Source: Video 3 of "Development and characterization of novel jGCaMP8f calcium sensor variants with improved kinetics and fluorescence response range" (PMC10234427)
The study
The authors mutate the green calcium sensor jGCaMP8f, measure the purified proteins, and compare the parent sensor with variants L27A and F366H in cultured human cells.

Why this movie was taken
It is one of three live-cell recordings of transfected HEK293T cells at 37°C given ATP (bolus, 50 µM final) to release intracellular calcium. The file has no descriptive caption; from the order in the text and figure this is probably the F366H variant, but that is not certain. The sensor gets brighter when calcium rises. Widefield fluorescence, 100x objective, 470 nm excitation. Top left: cell image in false colour (no colour key given) with a square region of interest, 1, and a white scale bar, probably 20 µm. Below: a trace labelled EX470, axis 1500 to 6000, apparently the intensity in region 1, drawn as the movie runs. Clock at top right, 0.00 to 46.60 s, 467 frames, about 0.1 s apart. The time of ATP addition and the meaning of the yellow square at top left are not stated.

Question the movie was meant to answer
Does the sensor's fluorescence change after ATP, and with what size and time course?

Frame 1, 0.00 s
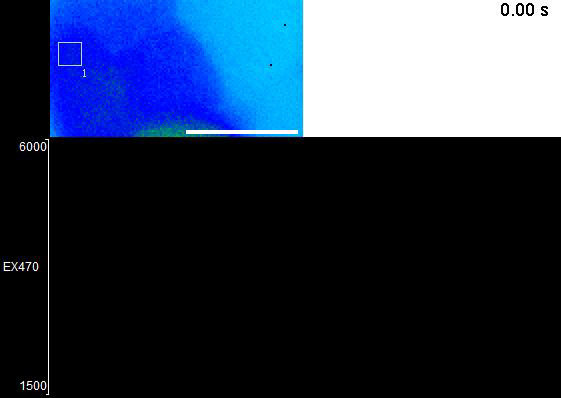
These are HEK293T cells making a jGCaMP8f-type sensor, probably F366H, in which calcium binding to calmodulin makes it grip a target peptide and brightens the attached circularly permuted GFP. From other work, resting cytosolic calcium is about 100 nM, because pumps push it out of the cell and into the endoplasmic reticulum. ATP outside the cell activates native P2Y receptors; Gq and phospholipase C then make IP3, which opens release channels in the reticulum. Pumps afterwards clear the calcium, while entry across the plasma membrane can prolong the signal. The experiment asks how the sensor reports this pulse; its trace will combine the cell's calcium kinetics with the sensor's affinity, binding and release rates.

The cells are probably at rest, with the sensor mostly calcium-free, though one frame cannot prove it and no trace has been drawn. Sensor-expressing cells fill the region 1 side and meet a fairly uniform, probably cell-free area. Faint mottling near region 1 and a stronger patch at the lower edge probably mark more sensor or thicker cytoplasm; in widefield, neither can be told from higher calcium without a change over time. Without a colour key, even the brightness order is inferred.

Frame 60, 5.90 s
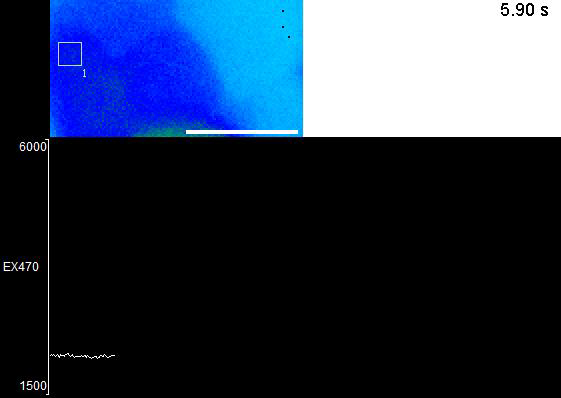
The cells hold a steady resting state: calcium leaking into the cytosol is probably matched by the pumps removing it, so the fraction of sensor bound to calcium stays constant. Over 5.9 s the trace from region 1 stays near 2,200 units, with only about 1–2% jitter and no sustained rise, and the cell pattern barely changes. This supports the earlier reading of rest, at least in region 1. A fast jGCaMP8f-type sensor should follow a large release within a second, so none has probably happened here, although a low-affinity variant could miss small calcium changes.

The mottling and the stronger patch at the lower edge persist, which fits fixed differences in sensor amount or cell thickness better than passing calcium signals. Any bleaching is too small to separate from noise. ATP may not have arrived yet, or may not have triggered release; the flat trace cannot tell these apart. It does give the baseline for any later response, though it includes background light as well as sensor.

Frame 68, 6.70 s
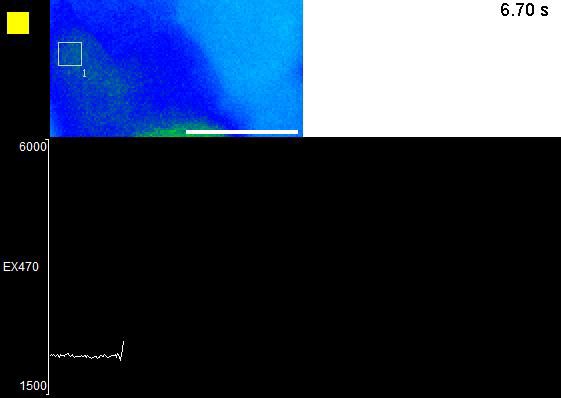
The cells are probably starting to release calcium, which loads the sensor's calmodulin and brightens its GFP. Region 1's trace stays near baseline until about 6.3 s, dips slightly, then climbs to roughly 2,450 units by 6.7 s. That is only about 12% above baseline, but well beyond the earlier jitter. The cytoplasm around region 1 brightens most, with weaker gains below it and at the lower edge, so the start already looks uneven, with no clear wave.

The yellow square appears at 6.2 s and probably marks ATP addition; in the paper's two companion recordings the steep rise also follows it. Here the lag is about 0.3 s, which leaves little time for mixing, Gq signalling and IP3 production. The probably cell-free area starts to brighten at about 6.0 s, before region 1's trace rises, so some of the new light probably comes from the bolus, by scatter or a focus change. During the dip, region 1 itself brightens slightly in the picture. The trace therefore probably has background subtracted, and the dip need not mean falling calcium. A sustained rise is still needed to confirm release. The rising trace also settles the brightness order: mottled areas are brighter than the smooth cell area.

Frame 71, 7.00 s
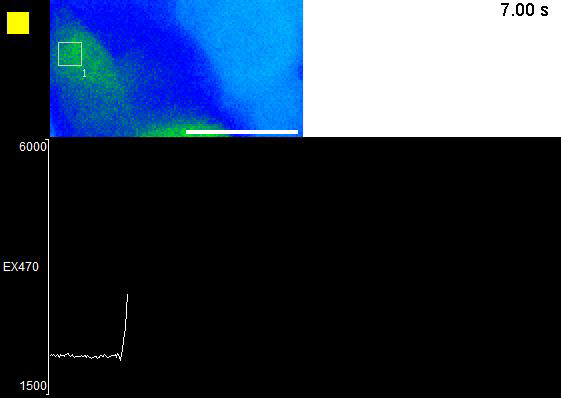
The cells are now releasing calcium strongly, and more of the sensor is becoming calcium-bound. Region 1 climbs without pause from about 2,450 to 3,270 units, roughly 50% above baseline, in steps that grow slightly and then hold. Release is therefore still outrunning the pumps. Calcium probably helps to sustain this by promoting further opening of IP3 receptors. The parent jGCaMP8f responds within milliseconds in other work, so this slower climb probably follows mainly signalling and release, though a variant's slower binding could contribute.

The response is uneven. At 6.7 s the lower mottled area was about as bright as region 1, but the cytoplasm around region 1 has now pulled ahead, up to a sharp border that is probably the cell's edge. The lower-edge patch gains less. Fixed differences in sensor amount cannot easily explain this change in ranking; earlier or stronger release, or a separate overlapping cell, could. The probably cell-free area barely changes, which makes added scattered light an unlikely cause and strengthens the case for real calcium release.

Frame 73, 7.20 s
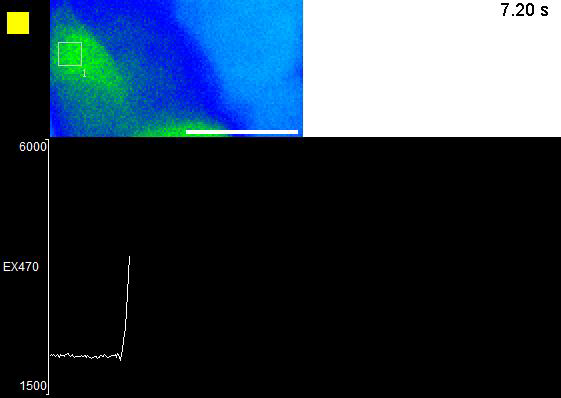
Calcium release in the region 1 cell still outpaces removal, and the sensor keeps loading. Region 1 rises from about 3,270 to 3,940 units, roughly 80% above baseline, in two nearly equal steps of about 330. The climb shows no plateau, so the sensor is not yet saturated. It is no longer clearly accelerating either: IP3 receptor opening may be near its maximum, or pumps and sensor kinetics may be offsetting further feedback. The trace cannot separate these. Any background light left in region 1 means the sensor's true fractional gain is larger.

The cytoplasm around region 1 brightens most and now rivals the lower-edge patch, which gains only modestly. Weaker brightening also extends into the cytoplasm below and beyond the sharp border. This probably reflects thinner or less sensor-rich cytoplasm, or a neighbour, responding together with region 1; out-of-focus widefield light could contribute, so it need not be a travelling wave. The probably cell-free area also brightens, but only by about a twentieth as much as region 1, which again favours a mainly cellular response.

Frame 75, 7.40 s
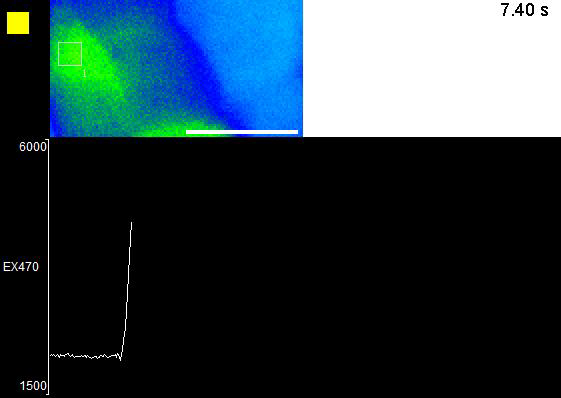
Calcium release in the region 1 cell still exceeds removal, and its sensor has now more than doubled its signal. Region 1 rises from about 3,940 to 4,550 units, roughly 108% above baseline, in two steps of about 300. These are marginally smaller than the earlier 330, close to the reading error, so release may be easing or the sensor may be starting to fill, but there is no plateau yet.

The weaker cytoplasm beyond the sharp border also brightens clearly, with its mottling reaching closer to the cell margin. A small, dimmer strip remains just outside part of that border, with brighter cytoplasm farther out. Blur from region 1 should fade with distance, so this favours calcium release in that cytoplasm too, probably in a neighbouring or overlapping cell. The outward spread could still be a rise everywhere at once, crossing the display threshold later where cytoplasm is thin or sensor-poor, rather than a wave. The lower-edge patch gains modestly. The probably cell-free area creeps brighter by a small fraction of this, as blurred light from the cells would make it do.

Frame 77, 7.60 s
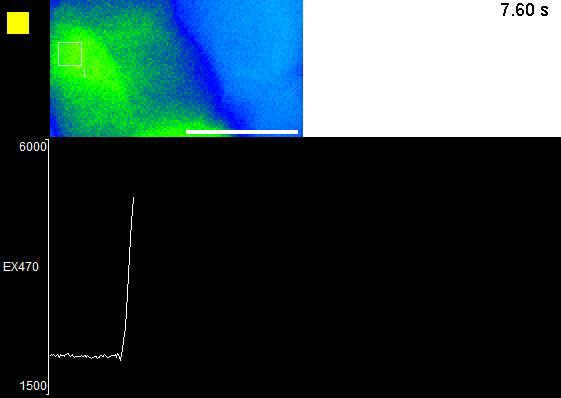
Calcium in the region 1 cell probably still rises, but the sensor's gain is now slowing. Region 1 climbs from about 4,550 to 4,980 units, roughly 126% above baseline, in unequal steps of about 170 and 265. Their average, near 220, falls clearly below the earlier 300 or so, which strengthens the hint of easing seen before. IP3-gated release may be declining as the reticulum empties or as high calcium inhibits the receptors, pumps may be catching up, or the sensor may be filling. The trace alone cannot separate these, and there is still no plateau.

The cytoplasm below region 1 and beyond its sharp border brightens throughout, and the dimmer strip beside the border is partly filling in. This broad rise fits release across the cell or cells better than a travelling wave. The cell margin also gains signal, probably from thin cytoplasm crossing the display threshold rather than the cell spreading in 0.2 s. The probably cell-free area gains only slightly, so added background light cannot explain the cells' rise.

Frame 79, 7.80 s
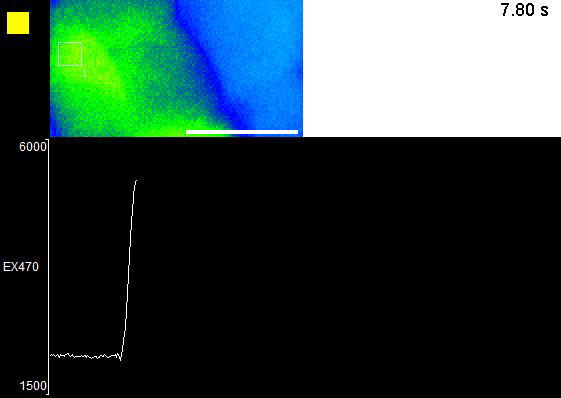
The region 1 cell is nearing its calcium peak: release still exceeds removal, but the margin is shrinking. Region 1 climbs from about 4,980 to 5,280 units, roughly 140% above baseline, in steps of about 175 and then 125. This is half the earlier rate or less, and the trace visibly bends over, so the slowing suggested in the last note is real. The first half of the rise so far took about 0.8 s from onset.

The bend could still mean falling IP3-gated release, pumps catching up or a filling sensor. The shape of the decay should help: a saturated sensor would probably hold a flat top, whereas a sensor with room to spare would peak and fall as calcium is cleared.

The surrounding cytoplasm keeps brightening, including below region 1 and beyond its sharp border, where the dimmer strip has nearly filled in. Region 1's cytoplasm stays brightest, so this is a shared rise, perhaps slightly delayed there, although the display cannot time it.

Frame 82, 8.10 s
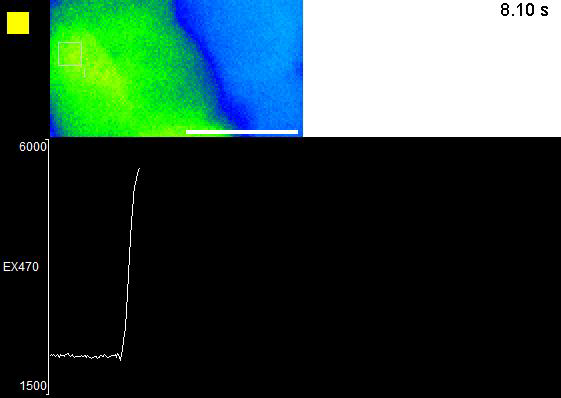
Release and removal of calcium are now almost balanced in the region 1 cell, although the cell has not yet peaked. Region 1 climbs from about 5,280 to 5,490 units, roughly 150% above baseline, in steps of about 105, 60 and 50. The last steps are about one-sixth of the fastest ones, so the signal is creeping up rather than flat. The slow tail could be a declining IP3-gated release nearly met by pumps, or a sensor nearing saturation or binding slowly. Only the decay can help choose between these.

The cytoplasm beyond the sharp border and below region 1 is still brightening clearly, and the region 1 cell stands out less than before. If every part shared one calcium time course, all should slow together whatever their sensor content. The catching up therefore hints at a later or slower rise in that cytoplasm, probably a neighbouring or overlapping cell, though the false-colour scale could exaggerate it.

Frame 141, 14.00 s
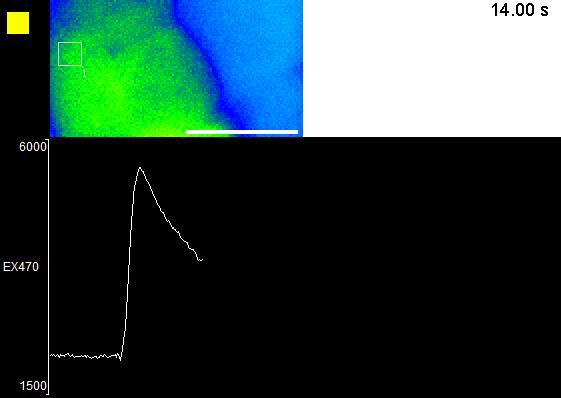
The region 1 cell peaks and then clears its calcium, so removal now outpaces release and the sensor unloads. The trace tops out near 5,500 units at about 8.2 s, roughly 150% above baseline, with no flat top, which argues against a deeply saturated sensor. It then loses about 750 units by 10.1 s but only about 180 between 13 and 14 s, ending near 3,900. About half the gain remains nearly 6 s after the peak, against a half-rise of under 1 s.

In other work jGCaMP8f releases calcium in well under a second, so this decay probably follows pumping by SERCA and the plasma membrane, slowed by residual release or calcium entry.

The cytoplasm below region 1 and beyond its border is brighter at 9.1 s than at 8.1 s, while region 1 is already falling. This supports a later peak there, in a neighbouring cell or another part of the same cell. By 14 s most of this cytoplasm has dimmed too.

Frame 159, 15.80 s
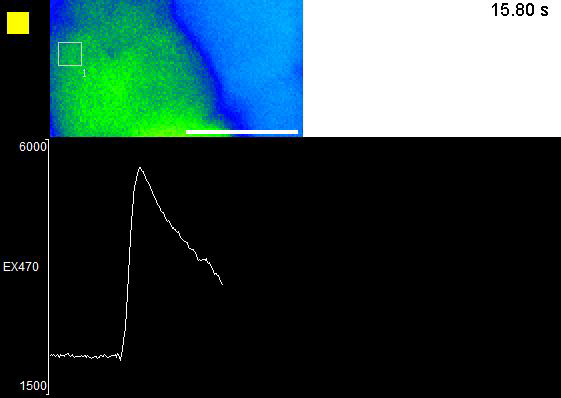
The region 1 cell keeps clearing calcium, so pumping still outpaces release and entry. Its trace hovers near 3,900 units from about 13.6 to 14.4 s, then falls to about 3,440, leaving nearly 40% of the peak gain. The pause exceeds the usual jitter, but it probably comes from movement rather than calcium. Around 14.3 s the cell pattern shifts sideways by about 0.3 µm if the scale bar is 20 µm, and the lower-edge patch and the opposite cell edge dip and then brighten together. A small burst of IP3-gated release or calcium entry is therefore not needed to explain the pause, though it is not excluded.

After the pause, the signal falls at about 290 units per second, at least as fast as from 10 to 13 s. The small loss I noted for 13–14 s therefore partly reflected this pause rather than clearance steadily slowing.

Region 1 and the cytoplasm toward the nearby margin dim, while the cytoplasm below and the lower-edge patch stay brighter. That fits their later peak, but more sensor or thickness there would also help. The probably cell-free area dims only slightly, which argues against fading lamp light as the main cause of the fall.

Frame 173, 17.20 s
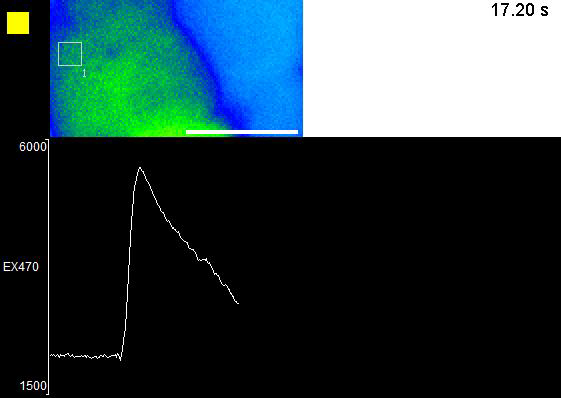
The region 1 cell keeps clearing calcium and the sensor keeps unloading. Its signal falls from about 3,440 to 3,100 units, leaving roughly 27% of the peak gain. The fall nearly stops for about 0.2 s near 16.0 s, a hold close to the jitter, so it is weak evidence for another burst of release.

Apart from such pauses, the signal has fallen at a roughly steady rate, averaging about 230 units per second since 10.1 s, although the gain above baseline shrank by nearly two-thirds. Simple first-order clearance, with a linear sensor, should have slowed by a similar factor. Residual release or entry may be fading as pumps continue, pumps may have worked near their maximum, or the partly filled sensor may have compressed the early fall. The lack of a flat top excludes deep saturation, not this partial filling.

The cytoplasm below region 1 also dims, so clearance is shared. The lower-edge patch stays brightest, as it was at rest, which favours more sensor or thickness there.

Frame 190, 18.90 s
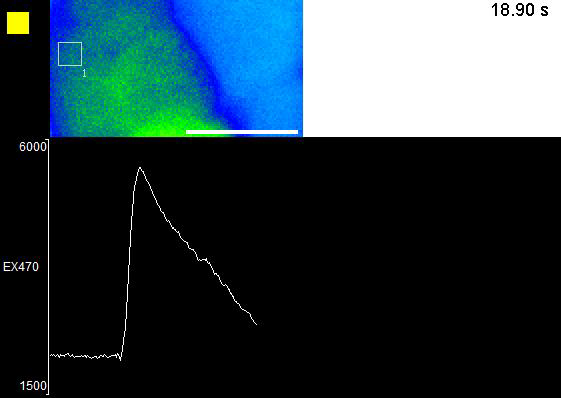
The region 1 cell keeps clearing calcium, bringing its sensor close to its resting, mostly calcium-free state. Its signal falls from about 3,100 to 2,725 units, leaving roughly 16% of the peak gain. The fall eases between about 17.5 and 18.0 s and then recovers, a small change that could be residual release or noise.

The average loss, about 220 units per second, hardly differs from the earlier 230, although far less gain remains. Partial sensor filling should matter less at this low signal, so it no longer explains the steady fall well on its own. Fading release or entry, which would let the pumps' net removal gain ground, now seems likelier. The sensor's cooperative calcium binding could also steepen the late fall, and the trace cannot separate these.

The cytoplasm below region 1 dims too, but still stays brighter than region 1, as does the lower-edge patch. Recovery is therefore shared, though region 1 does not represent every cell's timing.

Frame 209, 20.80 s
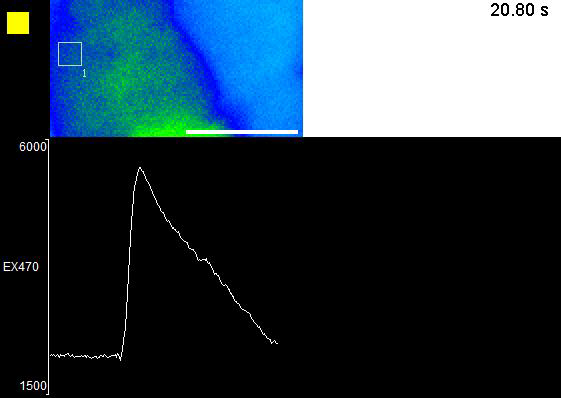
The region 1 cell clears most of its remaining calcium, then removal is nearly matched slightly above rest. Its signal falls from about 2,725 to 2,430 units by roughly 20.2 s, at about 225 units per second, then nearly levels to about 2,400 by 20.8 s. About 7% of the peak gain remains, still some 10% above baseline and beyond the resting jitter.

Some flattening is expected as pumps run out of excess calcium, but a simple approach to rest should have slowed gradually rather than bend this sharply. A little residual release or calcium entry, perhaps opened by store depletion, could hold calcium up. With only 0.6 s of levelling, noise or a small movement like the one near 14 s also remains possible.

The cytoplasm beside and below region 1 dims further, so clearance is still shared, while the lower-edge patch stays brightest. Region 1 is therefore nearly recovered, whereas that cytoplasm probably retains more bound sensor, more sensor overall, or both.

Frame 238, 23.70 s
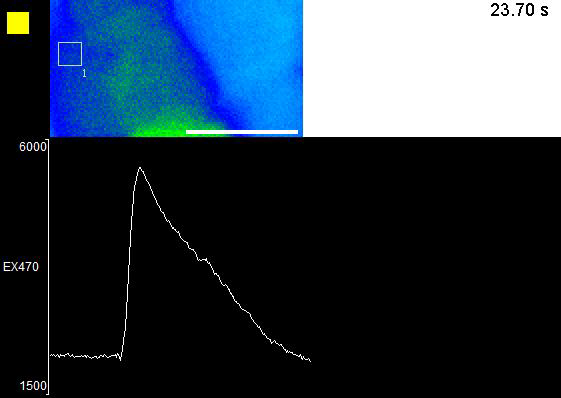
The region 1 cell clears nearly all its remaining calcium, and its sensor approaches its mostly calcium-free resting state. The hold near 20.8 s was brief. The signal then falls at roughly 160 units per second until about 21.6 s, slows to about 75, and crosses baseline shortly before 23 s, some 15 s after the peak. This final slowing is what pumps should show as excess calcium runs out. It also argues against large sustained calcium entry here.

The trace slips on to about 2,110 units, some 4% below baseline, but this need not mean that calcium is below rest. In the picture, region 1 is still slightly brighter than before ATP, and so is the probably cell-free area. If the trace has background subtracted, as the early dip suggested, background light that stayed raised after ATP would pull it down, so the crossing time is only approximate.

The cytoplasm beside, below and beyond the sharp border also dims, but stays farther above its own resting level than region 1 does. It probably clears calcium later or more slowly. The lower-edge patch dims too, yet remains brightest.

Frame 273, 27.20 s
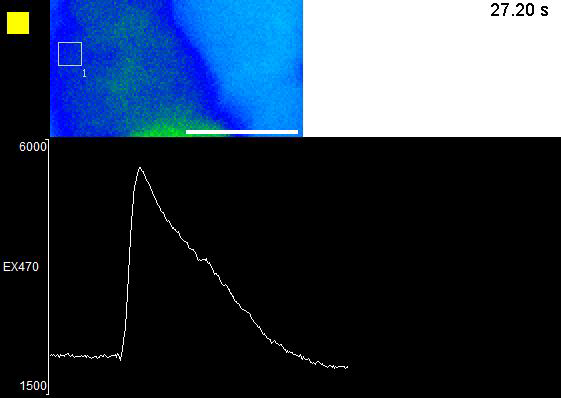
The region 1 cell is almost back at rest, while the cytoplasm beyond its sharp border is still clearing calcium. Region 1's trace falls at about 60 units per second, then nearly levels around 1,970 from roughly 25.4 s, about 10% below baseline and well beyond the jitter. Nothing suggests a second release.

The picture does not show the same undershoot: region 1 remains slightly brighter than before ATP, as does the probably cell-free area. The most economical reading is that background light rose when ATP was added, stayed partly raised and is subtracted from the trace. If that light also overlies the cell, the sensor signal could truly be lower; if it does not, the undershoot is largely an artefact. Plasma membrane pumps, still activated by calmodulin, could also hold calcium below its starting level, but the trace is not good evidence for this.

The cytoplasm beyond the border still keeps roughly a third or more of its peak gain in the picture, and the lower-edge patch dims clearly toward its resting level. This probably means slower clearance, or lasting release or entry, in a neighbouring or overlapping cell; the raised background adds a little.

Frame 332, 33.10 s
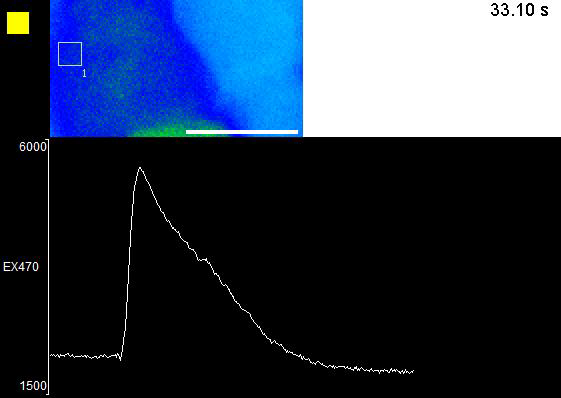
The region 1 cell stays quiet, with no second calcium release, while the cytoplasm beyond the sharp border goes on recovering. Region 1's trace slips from about 1,970 to 1,900 units, roughly 14% below baseline, with most of the loss before about 30 s. In the picture, region 1 only settles closer to its brightness before ATP and is not dimmer than it was then. The trace undershoot is therefore poor evidence for calcium below rest, and the raised background remains the simplest reason for the difference.

The cytoplasm beyond the border fades steadily but stays above its resting level, and the lower-edge patch continues toward its own. Their long tail probably reflects slower clearance or lingering calcium entry there, so the fading is still recovery rather than a loss below rest. The cell margin holds its place, so obvious retraction is unlikely.

In both companion recordings, region 1 shows a small second hump at about 25–30 s, which this cell lacks. If ATP remains in the bath, its quiet probably reflects receptor desensitization or incompletely refilled stores; cells may also simply differ.

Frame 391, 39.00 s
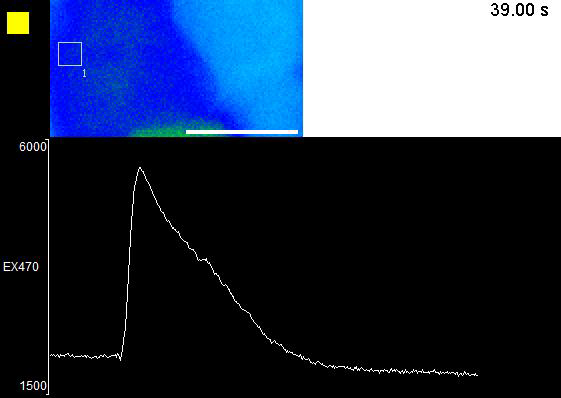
The region 1 cell stays quiet, with no second calcium release, as the slower cytoplasm around it nears the end of its recovery. Region 1's trace creeps down from about 1,900 to 1,840 units, roughly 16% below baseline, at about 10 units per second. The small wiggles near 36–38 s are no larger than the jitter.

In the picture, region 1 dims by a similarly small step and comes to within a little of its brightness before ATP. The slow decline is thus real in both records, but the apparent deficit is not. The decline could be the last of the calcium recovery, slow bleaching or focus drift. Bleaching alone fits less well, since the first 6 s fell at only about half this rate or less. Lower-than-rest calcium is not needed.

The cytoplasm just beyond the sharp border has almost reached its resting level, while the part farther out still stays above it. The lower-edge patch is also nearly recovered. Clearance therefore ends many seconds later there than around region 1. The probably cell-free area hardly changes and remains brighter than before ATP.

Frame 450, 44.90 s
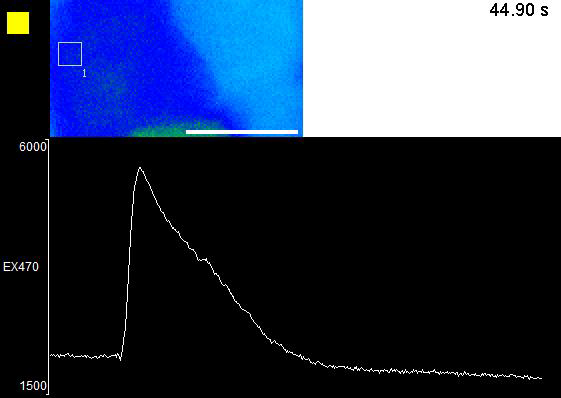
The region 1 cell stays quiet, with no second calcium release, and the cytoplasm beyond its sharp border brings its long recovery almost to an end. Region 1's trace drifts from about 1,840 to 1,780 units, roughly 19% below baseline, at the same 10 or so units per second as before. In the picture, however, region 1 now looks almost the same as it did before ATP.

The trace and picture move together throughout this late period, but their relation differs from the one before ATP by about 400 units. The difference appeared around ATP addition, when background light rose. A background-subtracted trace would behave this way. The lower trace therefore does not by itself show a loss of sensor or calcium below rest.

If the extra light also overlies the cell, some true dimming remains possible. Bleaching, focus drift or mild acidification could cause it: plasma membrane pumps exchange calcium for protons [PMC4094512], and GFP-based sensors dim at lower pH, but nothing here measures pH. The cytoplasm farthest beyond the border and the lower-edge patch still sit slightly above their resting levels.

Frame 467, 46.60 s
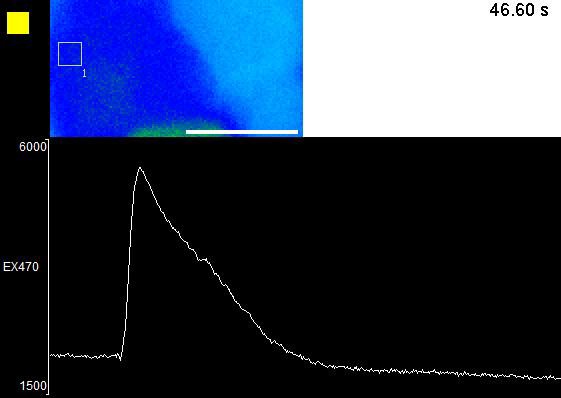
The region 1 cell ends the recording at or near rest, with pumps and leak probably in balance and no second calcium release. Its trace stays near 1,780 units, about 19% below baseline, although in the picture region 1 is about as bright as before ATP. A loss of 10 units per second would cost only some 17 units here, within the jitter, so this interval cannot show whether the slow decline has stopped. The nearby cytoplasm and lower-edge patch hardly change and sit close to, or slightly above, their resting levels.

The region 1 cell therefore gave one calcium pulse, about 2 s to a peak 150% above baseline, half gone some 6 s later and back to baseline about 15 s after the peak. The surrounding cytoplasm rose and recovered later. The rise probably follows P2Y–IP3 signalling, and the fall mostly pumping, slowed by fading release or entry. The background shift at ATP addition makes the return time and the size of the gain approximate. One traced region without a calibration or ATP-free control cannot separate the sensor's own kinetics from the cell's.

